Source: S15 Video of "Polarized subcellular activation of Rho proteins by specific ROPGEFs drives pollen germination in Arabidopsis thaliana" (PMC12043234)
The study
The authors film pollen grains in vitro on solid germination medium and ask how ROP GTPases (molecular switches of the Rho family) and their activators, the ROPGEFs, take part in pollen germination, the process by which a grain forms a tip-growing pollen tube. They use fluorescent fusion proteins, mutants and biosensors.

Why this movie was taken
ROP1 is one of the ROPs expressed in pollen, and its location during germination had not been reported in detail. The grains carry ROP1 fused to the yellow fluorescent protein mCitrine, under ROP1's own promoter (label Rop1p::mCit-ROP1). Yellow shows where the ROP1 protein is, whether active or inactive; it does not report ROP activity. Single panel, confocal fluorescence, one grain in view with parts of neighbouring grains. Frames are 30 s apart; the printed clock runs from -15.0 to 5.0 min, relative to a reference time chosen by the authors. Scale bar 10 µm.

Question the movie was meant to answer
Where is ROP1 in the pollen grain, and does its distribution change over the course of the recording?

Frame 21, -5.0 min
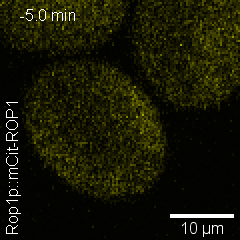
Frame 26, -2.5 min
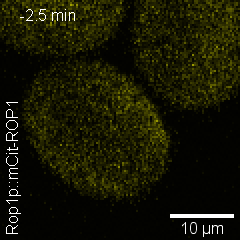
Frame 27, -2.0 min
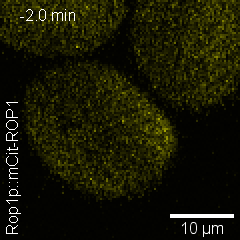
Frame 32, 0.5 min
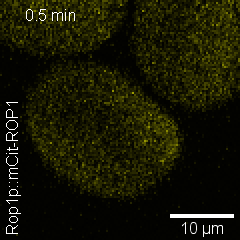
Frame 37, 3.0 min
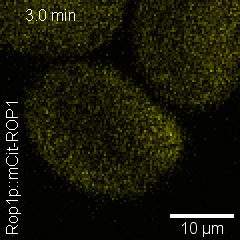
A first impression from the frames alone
ROP1 enriches at the emergence site before the clear shape change, as a deep zone rather than a membrane patch. Seen: mCit-ROP1 stays raised at this stretch from about -4.5 min (about one fifth by the earlier notes), the edge jumps out at -2.0 min, and the excess then fills the bulge. It stays several micrometres deep and no persistent thin edge line appears. Known: active ROP acts at the plasma membrane, and ROPGEFs are its recruiters there. Inference: ROP1 may be supplied to the site as a cytoplasmic or vesicle-borne pool while only a small fraction binds membrane, so activator and switch could have different spatial patterns. Crowded cytoplasm at the site would look the same, and the enrichment may not be specific to ROP1.

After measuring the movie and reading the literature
ROP1 gathers modestly beneath the emergence site
In the one pollen grain filmed, ROP1 became about a fifth to a quarter brighter in a shallow layer beneath the surface roughly two minutes before the tube bulged there, on a flank already brighter than the rest; the paper itself mentions a moderate, non-membrane rise of ROPs at this site, and whether it is specific to ROP1 is untested.

First, what is missing: no free fluorophore, vesicle marker or anchor mutant was filmed with ROP1, so the cause cannot be tested here, and there is one ROP1 grain.

A pollen grain must choose where its tube will emerge. ROP activators and the active-ROP sensor CRIB4 form a peripheral patch there. Does ROP1 protein itself gather first, and in what form?

In this grain it does brighten. In frames 22-25 the future bulge rises from 1.30 to 1.54 times the opposite flank while other rim sectors hardly change. A fixed outline gives +0.26, permutation p 0.0002, above every run-of-four null. Signal first crosses the old outline at -2.0 min, so the lead is about two minutes.

Three parts of the description fail. The flank was already the brightest rim at -15 min, centred some 20° away; the late event is a shift and sharpening. The early excess is not several micrometres deep but lies 0.6-2.4 µm under the edge. And the deep zone in the bulge is mostly geometry: moving the old profile outward by 1.6 µm predicts 13-29% excess at 3-7 µm, against 23-32% measured, and nothing rises inside the old outline. The bright layer moves out with the edge. No thin membrane line is resolved, though a weak one, or one off the measured angle, would be missed.

Among the other ROPs, aligned to their own emergence, ROP3 rises by 0.23, partly perhaps because its outline tapers slowly; ROP5 does not rise. That is two of three grains. All three have a bright zone from the start. The GEF12 movie is too noisy to decide.

Crowding of cytoplasm under the site remains the simplest account: in Fig 1I cytosolic GEF12 climbs toward the site while GEF8 in the same grain spikes. Against it, ROP5 lacks the late step and the paper calls GEF12 evenly diffuse. A vesicle-borne pool is possible, since ARO1-labelled vesicles peak there 6-3 min before germination, and hidden membrane binding is possible, since N-terminal tags weaken it in moss.

The paper already reports the essential result: cytoplasmic ROPs with a moderate increase in the cytosolic region of the site and no membrane association; Fig 4B plots this grain. Lead time, layer depth and lateral shift are not given. The printed zero is about two minutes late for this grain.

Verdict: a real, modest, single-grain rise, already in the paper, with onset and depth misdescribed and specificity untested.

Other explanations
1. Vesicle-borne ROP1 pool (first reader's idea), about 20%. For: vesicle-associated ARO1-GFP peaks beneath the future site 6-3 min before germination in two thirds of grains; RabA4b vesicles collect there; the layer is thin. Against: no vesicle marker with ROP1; the same facts fit crowding; no late rise in ROP5. Untested here.
2. Membrane recruitment hidden by blur, noise or tag, about 13%. For: CRIB4 patches at the periphery in 12/12 grains, mean raised from about -10 to 0 min (S7A); N-terminal tagging impairs membrane association of moss ROP4, and mCit-ROP1 is named as an N-terminal fusion; frame 26 excess lies at 0-1.2 µm. Against: edge/subcortex ratio does not rise. Weak or off-angle lines not excluded.
3. Thickness, tilt or focus change as the wall yields, about 7%. For: single plane, and frame 26 already shifts outward. Against: no outside signal before fr 27; other rim sectors flat.

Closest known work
PMC12043234 (source, opened): same grain, same conclusion; what is left is only the ~2 min lead, the ~2 µm layer and the ~20° shift, from one grain. PMC4404733 (opened): nearest outside paper; vesicle-associated ARO1-GFP peaks subjacent to the site 12-3 min before germination, then accumulates in the bulge; same place and time, different protein. PMC11712023 (opened): VPS13a:Venus and RabA4b intensify together at the future site; different proteins. PMC10813580 (opened): N-terminal tag reduces ROP4 membrane localization in moss. PMC5225640, PMC6473103, PMC6030205: search results only, not opened. Xiang et al. 2023 (ROP1/3/5, BDR8/9), named in the reviews, not found in the search.

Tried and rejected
Whole-grain segmentation (merged with neighbour in one frame) replaced by edge profiles. My own first reading that the excess becomes truly deep in the bulge was rejected: it is mostly edge displacement. Comparing ROP3 and ROP5 on the printed clock (+0.08, +0.03) replaced by alignment to each grain's own emergence (+0.23, +0.003). GEF12 as a crowding control rejected as too noisy. A check crashed at GEF8, completed in a check. CRIB4 read from figures and text, not its movie (movie limit reached).

